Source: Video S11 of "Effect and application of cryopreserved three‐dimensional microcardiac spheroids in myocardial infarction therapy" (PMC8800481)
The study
The authors make cardiomyocytes from human pluripotent stem cells, select them by the surface protein CD71, and form them into aggregates of different sizes ("microcardiac spheroids"). They test how these aggregates tolerate low oxygen and freezing, and then inject them into rat hearts after myocardial infarction.

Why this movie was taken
The text cites videos S10–S13 together for aggregates of human iPSC-derived cardiomyocytes thawed after 6 months in liquid nitrogen. The matching figure describes aggregates of different sizes with "calcium influx staining". Green is most likely this calcium signal; the dye is not named in the text available. It is a single-panel fluorescence view of many aggregates. The video has no caption of its own, so which size group it shows is unsure. The red scale bar at lower right has a blurred label, possibly 100 µm. No clock is printed and the frame interval is not given.

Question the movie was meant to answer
After freezing and thawing, what does the calcium signal in the aggregates do over time, and does it differ between aggregates?

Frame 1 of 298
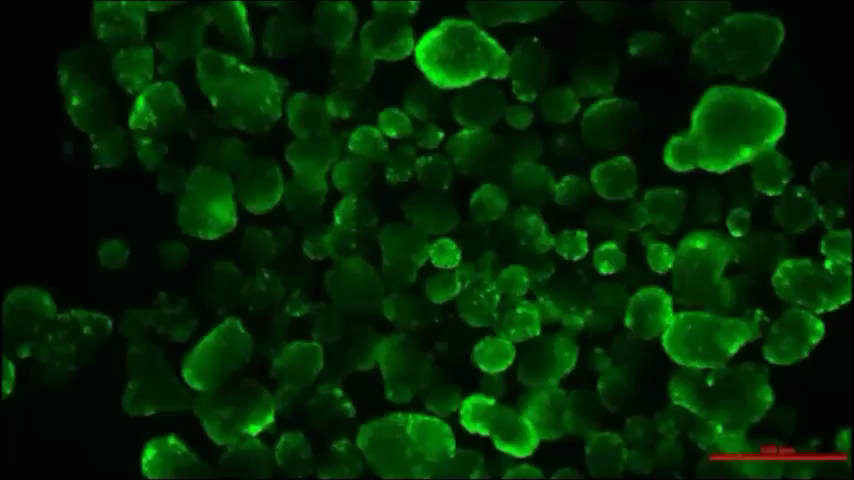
These are aggregates of human stem-cell-derived cardiomyocytes, probably loaded with a calcium dye and recovering after months in liquid nitrogen. In healthy cardiomyocytes, an action potential opens L-type calcium channels; the entering calcium triggers release from the sarcoplasmic reticulum through ryanodine receptors, myofilaments contract, and SERCA and the sodium-calcium exchanger then clear the cytosol. Immature stem-cell-derived cells usually fire spontaneously, and gap junctions let an aggregate fire as one unit. Freezing could damage membranes, calcium handling or these junctions, so the test is whether thawed aggregates still cycle calcium, and whether touching neighbours share a rhythm.

At this moment the aggregates retain dye and mostly smooth, cohesive outlines, which suggests many surface cells kept intact membranes. Baseline signal differs widely: a few large aggregates are bright while neighbours are dim. That could mean different calcium levels or phases of the beat, but also unequal dye loading or focal depth. Several larger aggregates have bright rims and darker cores, probably because dye and light penetrate poorly, though core cell loss is possible. Bright points on some surfaces may be single cells with high calcium, perhaps injured, or trapped dye. Some aggregates touch or look fused, so electrical coupling is possible. One frame cannot show beating; only changes over time can.

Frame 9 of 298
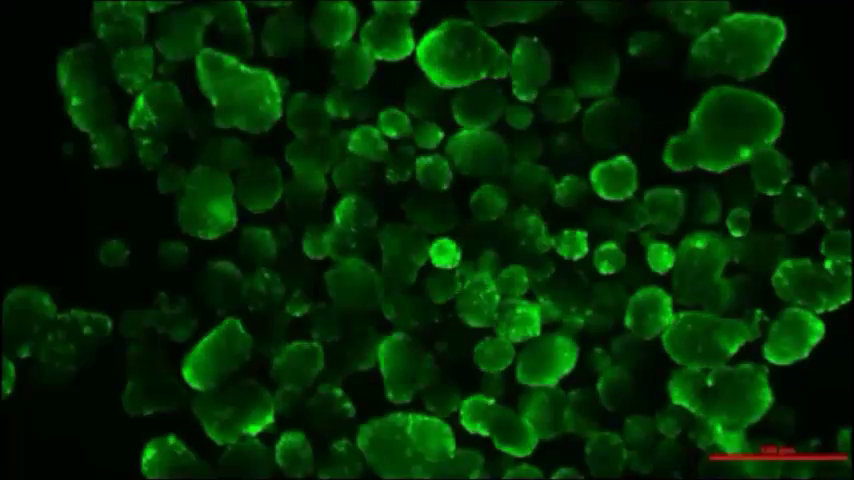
Thawed aggregates are cycling calcium, each on its own schedule. A rounded aggregate near the large budded one goes from dim to bright within a single frame and then holds much of that signal. A small aggregate and a larger oval one stay dim at first and light up several frames later. Meanwhile the two brightest large aggregates fade gradually over the interval. A fast rise and slower decline fit a calcium transient: probably channel entry and ryanodine-receptor release, then slower clearance by SERCA and the exchanger. Rises and falls in opposite directions argue against bleaching or lamp flicker.

Much of the brightness difference I noted at the start was therefore beat phase. The budded aggregate dims together with its bud, consistent with coupling. Near the scale bar, however, one aggregate brightens while the neighbour it abuts fades, so apparent contact does not guarantee electrical connection. No full cycle has been seen, so rhythm remains untested.

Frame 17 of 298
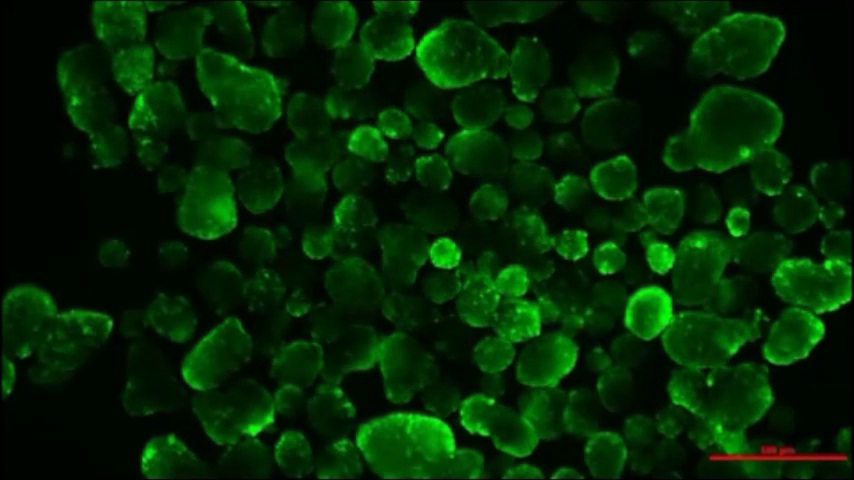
A second set of aggregates now fires while earlier ones recover, so thawed tissue is cycling calcium in both large and small aggregates. The round aggregate abutting a large elongated one jumps to full brightness between two consecutive frames and stays high. A small aggregate nearby, the big one at the lower edge and the touching pair at the far left rise at nearly the same step. These are mostly separate bodies, so the coincidence is probably chance or a camera updating more slowly than the movie, not shared pacing.

The rounded aggregate near the budded one, which fired earlier, is now fading. One aggregate has therefore shown both abrupt release and slower clearance, which supports the transient reading and suggests SERCA and exchanger function survived thawing, though no repeat beat is seen yet.

The elongated neighbour does not follow the round aggregate's jump, so those two are probably uncoupled. The far-left pair rising together fits gap-junction coupling, without proving it.

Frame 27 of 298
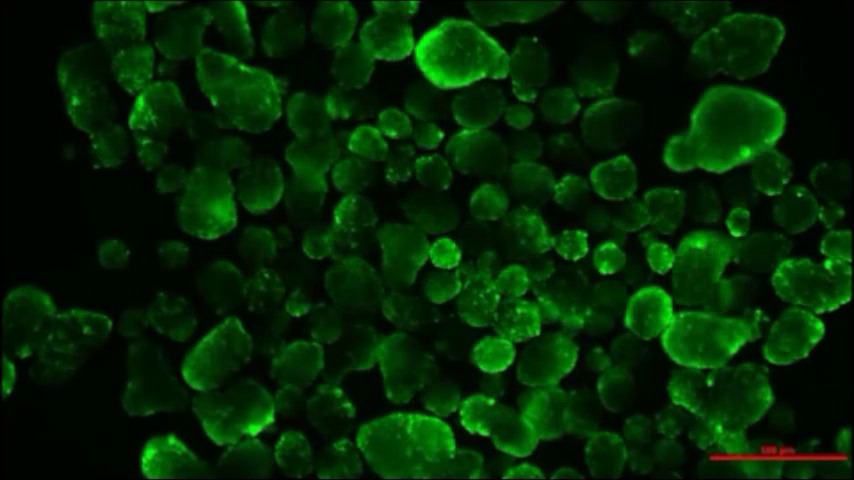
Individual aggregates can now be seen firing more than once. The budded aggregate, which started bright and then faded, brightens again together with its bud, so the thawed tissue has cleared calcium, recovered excitability and released it again. That is the first sign of repeated spontaneous beating, though one return does not establish a regular rhythm. The bud again following its parent strengthens the case for intact gap-junction coupling. The large teardrop-shaped aggregate also brightens late in the interval.

The elongated aggregate now rises several frames after its round neighbour jumped, while the round one declines. The bean-shaped aggregate above it rises at about the same step, as the small one beside that fades. My "probably uncoupled" reading of the round and elongated pair was too firm: independent pacemaking still seems likelier, but delayed conduction through a weak contact is possible. A fixed delay over repeated beats would favour conduction; a drifting one, independence.

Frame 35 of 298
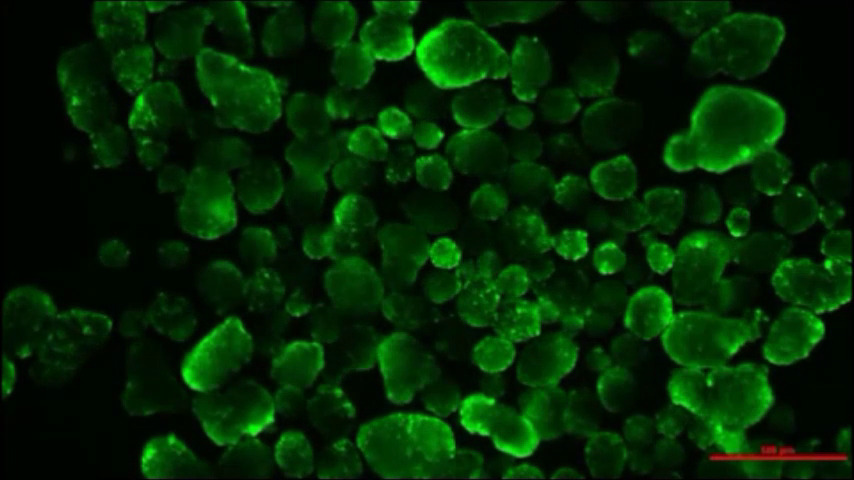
A further group of aggregates releases calcium while those that fired just before it clear theirs. After little change at first, the oval aggregate at lower left, the small rounded one beside it, a broader one beyond that and a large dim one near the centre all brighten late in the interval. They brighten across their visible bodies, as expected if coupled cells fire together. Many are separated by gaps, so independent pacemakers overlapping in time remains the simplest explanation. The teardrop-shaped and elongated aggregates fade meanwhile, which argues against a lamp change.

Both lobes of the dumbbell-shaped aggregate at the lower edge light up, while the rounded body touching it dims. Gap junctions probably join the fused lobes, whereas the adjacent body is either uncoupled or firing at a long delay.

Several speckled aggregates barely change, and their bright points persist. Those points are therefore more likely injured cells or trapped dye than beating cells, though these aggregates may simply be between beats.

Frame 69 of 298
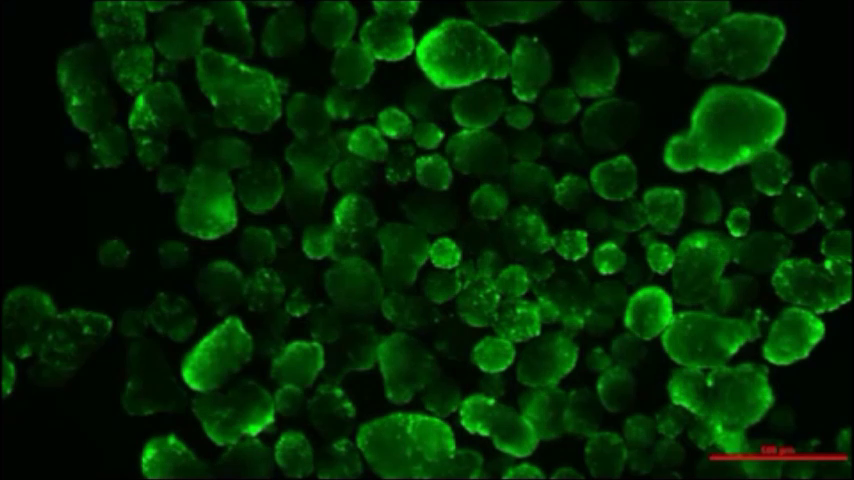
Many thawed aggregates release and clear calcium again without obvious loss of shape or baseline signal, so their calcium cycling is sustained, at least over this stretch. The budded aggregate and its bud fade together and relight together, and the teardrop-shaped aggregate also dims and recovers. The rounded aggregate near the budded one fires early, then declines slowly. The bean-shaped aggregate fires later, so pacemakers in separate bodies remain out of phase. Fast beats could be missed, so exact rates stay unknown.

The round aggregate fires again, and its elongated neighbour now rises in the same image, with no lag that can be resolved. Last time the elongated one followed by about seven frames. The delay has therefore shrunk within one cycle, which is not what conduction across a fixed contact predicts; two pacemakers with slightly different periods fit better, though one pair of flares is thin evidence.

Several speckled aggregates near the centre, some of them touching, brighten together around their fixed bright points early in the interval, then dim. They therefore probably still cycle calcium, even if the points themselves are injured cells or trapped dye. Their shared timing could reflect coupling through contact, but chance overlap is not excluded.

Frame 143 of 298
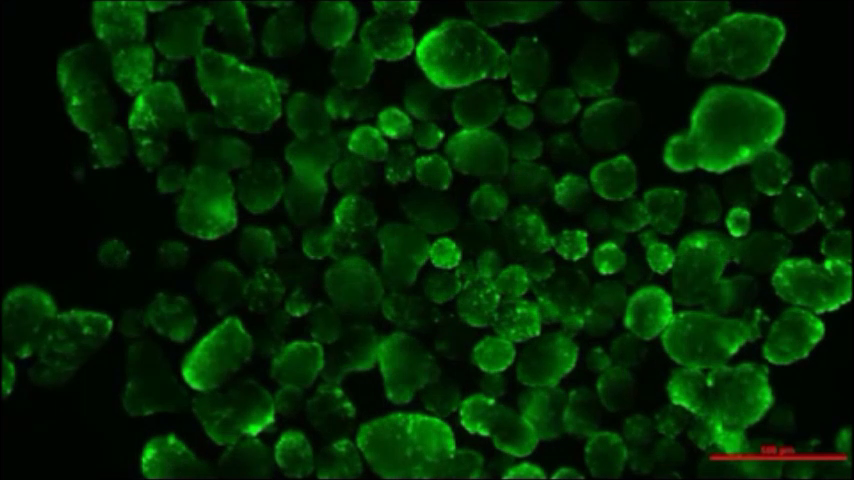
Thawed aggregates keep cycling calcium about halfway through the movie, with shapes, resting signal and peak brightness much as before, so stores still refill and no progressive calcium overload or run-down is evident. The budded aggregate and its bud flare together twice, about 34 frames apart, supporting stable coupling within a fused body.

The round aggregate starts this stretch declining, fires once near its middle, and has recovered by the end. Its touching elongated neighbour fires twice, about 34 frames apart: once shortly before the round one's flare, and again when the round one is well into recovery. The elongated body has gone from following, to coinciding, to leading. A lag that drifts and changes sign favours separate pacemakers with different periods, although intermittent conduction remains possible. The bean-shaped aggregate above now fires one image before the elongated one rather than with it, a smaller slip that would also fit slightly different rhythms.

The speckled aggregates near the centre brighten twice across their bodies around their fixed points, again nearly in step, strengthening the case that they contain living, excitable cells and that touching members may be coupled.

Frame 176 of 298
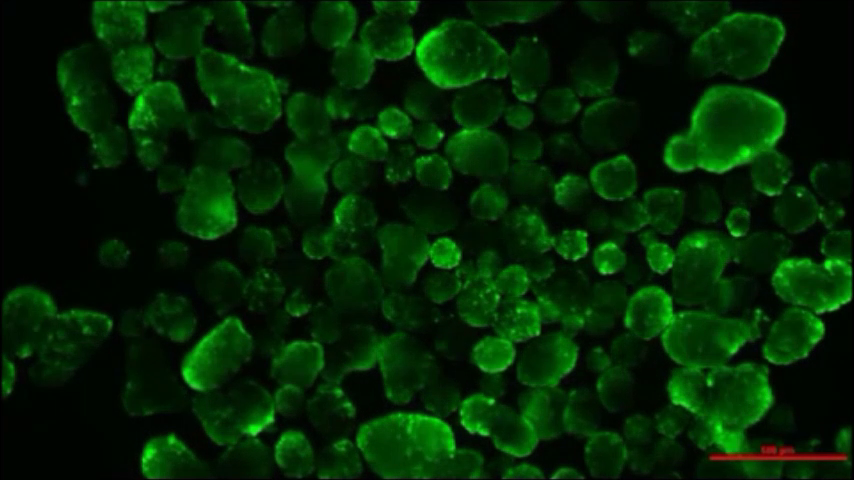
Thawed aggregates go on releasing and clearing calcium, each at its own phase. The round aggregate and the small one beside the bean-shaped body flare early. The bean-shaped body follows about one image later, as they begin to decay, and the elongated aggregate flares last. The small body and the bean therefore do not fire as one unit, although a lag this short leaves room for a slow link between them.

The elongated aggregate fires about 33 frames after its own last flare, whereas the round one took about 47. The elongated body led the round one's previous flare by about seven frames and now trails this one by about thirteen, because it has fitted in an extra beat. Differing periods of this kind point to separate pacemakers despite contact. The budded aggregate and its bud again fade and relight together.

Across the field, most aggregates end close to the phase where they began, although a small body below the budded one is dimmer. Similar intrinsic rates in cells of one type, near 34 frames per cycle, would explain this; slower bodies such as the round one depart from it. Shapes and resting signal hold, with no sign of progressive calcium overload.

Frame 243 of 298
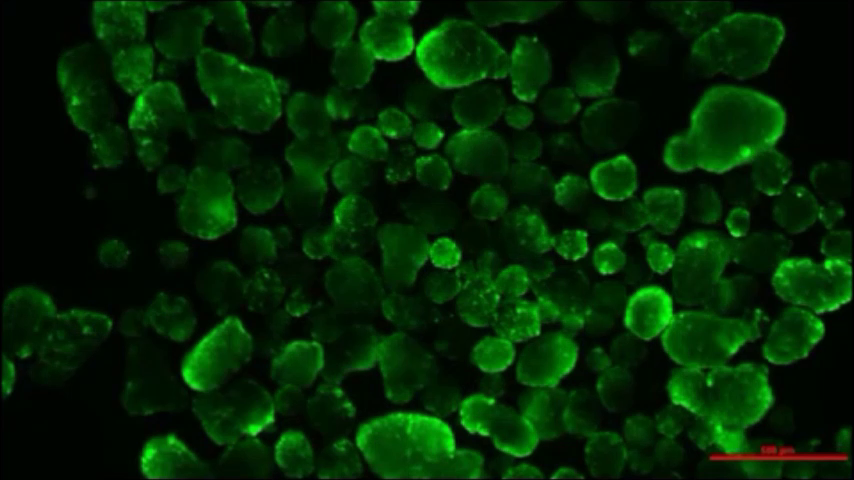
Thawed aggregates keep a regular spontaneous calcium rhythm late in the movie, but not a common one. The budded aggregate and its bud flare, decline and flare together again about 34 frames later. The rounded aggregate near it and the oval one beside the lower speckled group take about 40 frames between flares, and the round one touching the elongated body about 44. Each body keeping its own rate suggests local pacemaking, probably spontaneous depolarization of immature membranes plus rhythmic calcium release.

Within this stretch the round aggregate first fires with its elongated neighbour or just ahead of it. The elongated one then flares again about 34 frames later while the round one is still low, and is starting to fade when the round one fires. The offset has changed within a single cycle, which again favours separate pacemakers despite contact. The small body still flares one image before the bean-shaped one, so a slow link between those two remains possible.

Shapes, resting signal and peaks hold to within a few percent, so stores and clearance show no clear run-down.

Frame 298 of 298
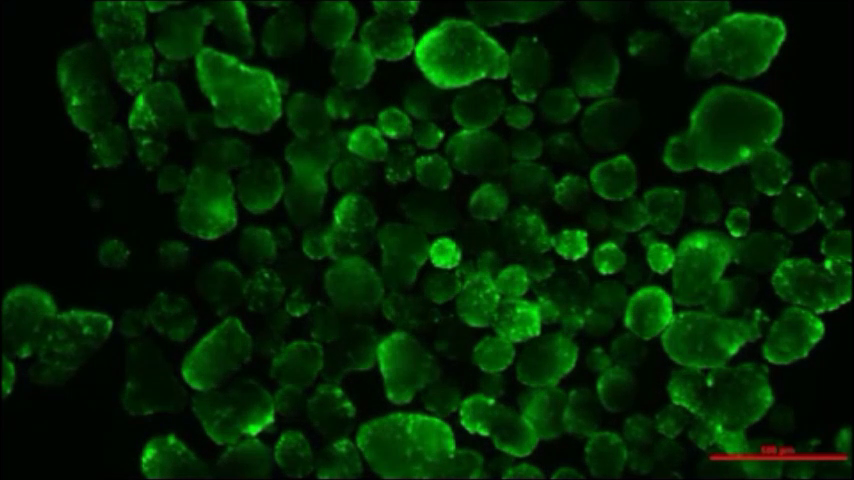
Thawed aggregates complete another calcium cycle and end the movie still active. The large upper-left aggregate and the teardrop-shaped one are dim or recovering as this stretch opens, flare together about 20 frames into it, clear their calcium, and are bright again about 34 frames later. Between those flares, the rounded and oval aggregates fire first. The budded aggregate follows together with its bud, and both then decline, so coupling within that fused body holds to the end.

The elongated aggregate peaks well before its round neighbour and has returned to rest when the round one fires, a longer lead than one cycle ago. This growing reversal of the early order supports separate pacemakers despite contact. The small body brightens just before or with the bean-shaped one, so a link there remains possible.

The speckled bodies near the centre brighten around their fixed points nearly in step, so they probably contain living, excitable cells. Not every body is active: a small dye-loaded one between a speckled aggregate and the flaring small one stays flat throughout. Calcium cycling has therefore survived storage in many aggregates, with differing phases and no clear run-down. Without an unfrozen control or clear contraction, full functional recovery remains untested.

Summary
These aggregates of human stem-cell-derived cardiomyocytes cycle calcium spontaneously after thawing. Each flare rises within one or two images and decays over several. In other hiPSC cardiomyocytes such transients need L-type calcium entry and sarcoplasmic-reticulum release, with SERCA refilling the store (PMC3069979); this movie does not identify those molecules. Flares appear within the first frames, and repeats from frame 27. The budded aggregate and its bud flare and fade together throughout, which suggests coupling within a fused body.

Separate bodies keep different rates. The small body beside the bean-shaped aggregate flares nine times, about 35 frames apart; the round one below it flares seven times, about 45 frames apart. Across 36 sampled bodies the period runs from about 26 to 45 frames, with a median near 36. Resting signal and peaks mostly slip by less than a tenth to frame 298, which could be bleaching; there is no clear overload or run-down. Real rates in seconds are unknown.

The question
The movie answers partly. Calcium signal in most thawed aggregates rises and falls repeatedly across all 298 frames. Aggregates differ in phase (compare frames 1, 17 and 69) and in period. Most speckled bodies near the centre also cycle, but a few bodies stay flat, including a small dye-loaded one between two flaring neighbours, so activity is widespread but not universal.

The image updates only every six to eight frames, giving 46 distinct images. Rise times are unresolved and faster beats could still masquerade as slow ones. Without an unfrozen calcium control, time scale or confirmed size group, the movie cannot show whether freezing changed the rhythm. It also cannot say why some bodies are silent.

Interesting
1. The elongated aggregate touches the round one, yet it follows by about seven frames near frame 20, coincides near frame 58, and later leads; their relative timing slips by a full cycle. They almost certainly pace independently, so contact probably has not built effective gap junctions, which could matter for joining host myocardium. Uncompressed cardiac spheroids placed apart also beat independently (PMC8313529). Faster voltage imaging, pacing one partner and connexin-43 staining would test this.

2. Some neighbours do stay in step. Two touching speckled bodies fire within about one frame of each other throughout, and a third keeps a lag of three to five frames. Contact may therefore couple some pairs and not others, perhaps depending on how long or firmly they have touched. Confidence is moderate, because similar periods or scattered light could help. Cutting the contact or blocking gap junctions would test it.

3. Rate shows no clear relation to rough diameter in the sampled bodies. Cell composition or maturity, such as the share of nodal-like cells, may matter more. This is a guess. Precise diameters with HCN4 staining would test it.

4. Outlines of five checked aggregates move by less than a pixel during flares. Contraction could be weak, uncoupled from calcium, or below this resolution. Confidence is low. Fast brightfield tracking alongside calcium, with unfrozen controls and a check for contraction blockers, would distinguish these.

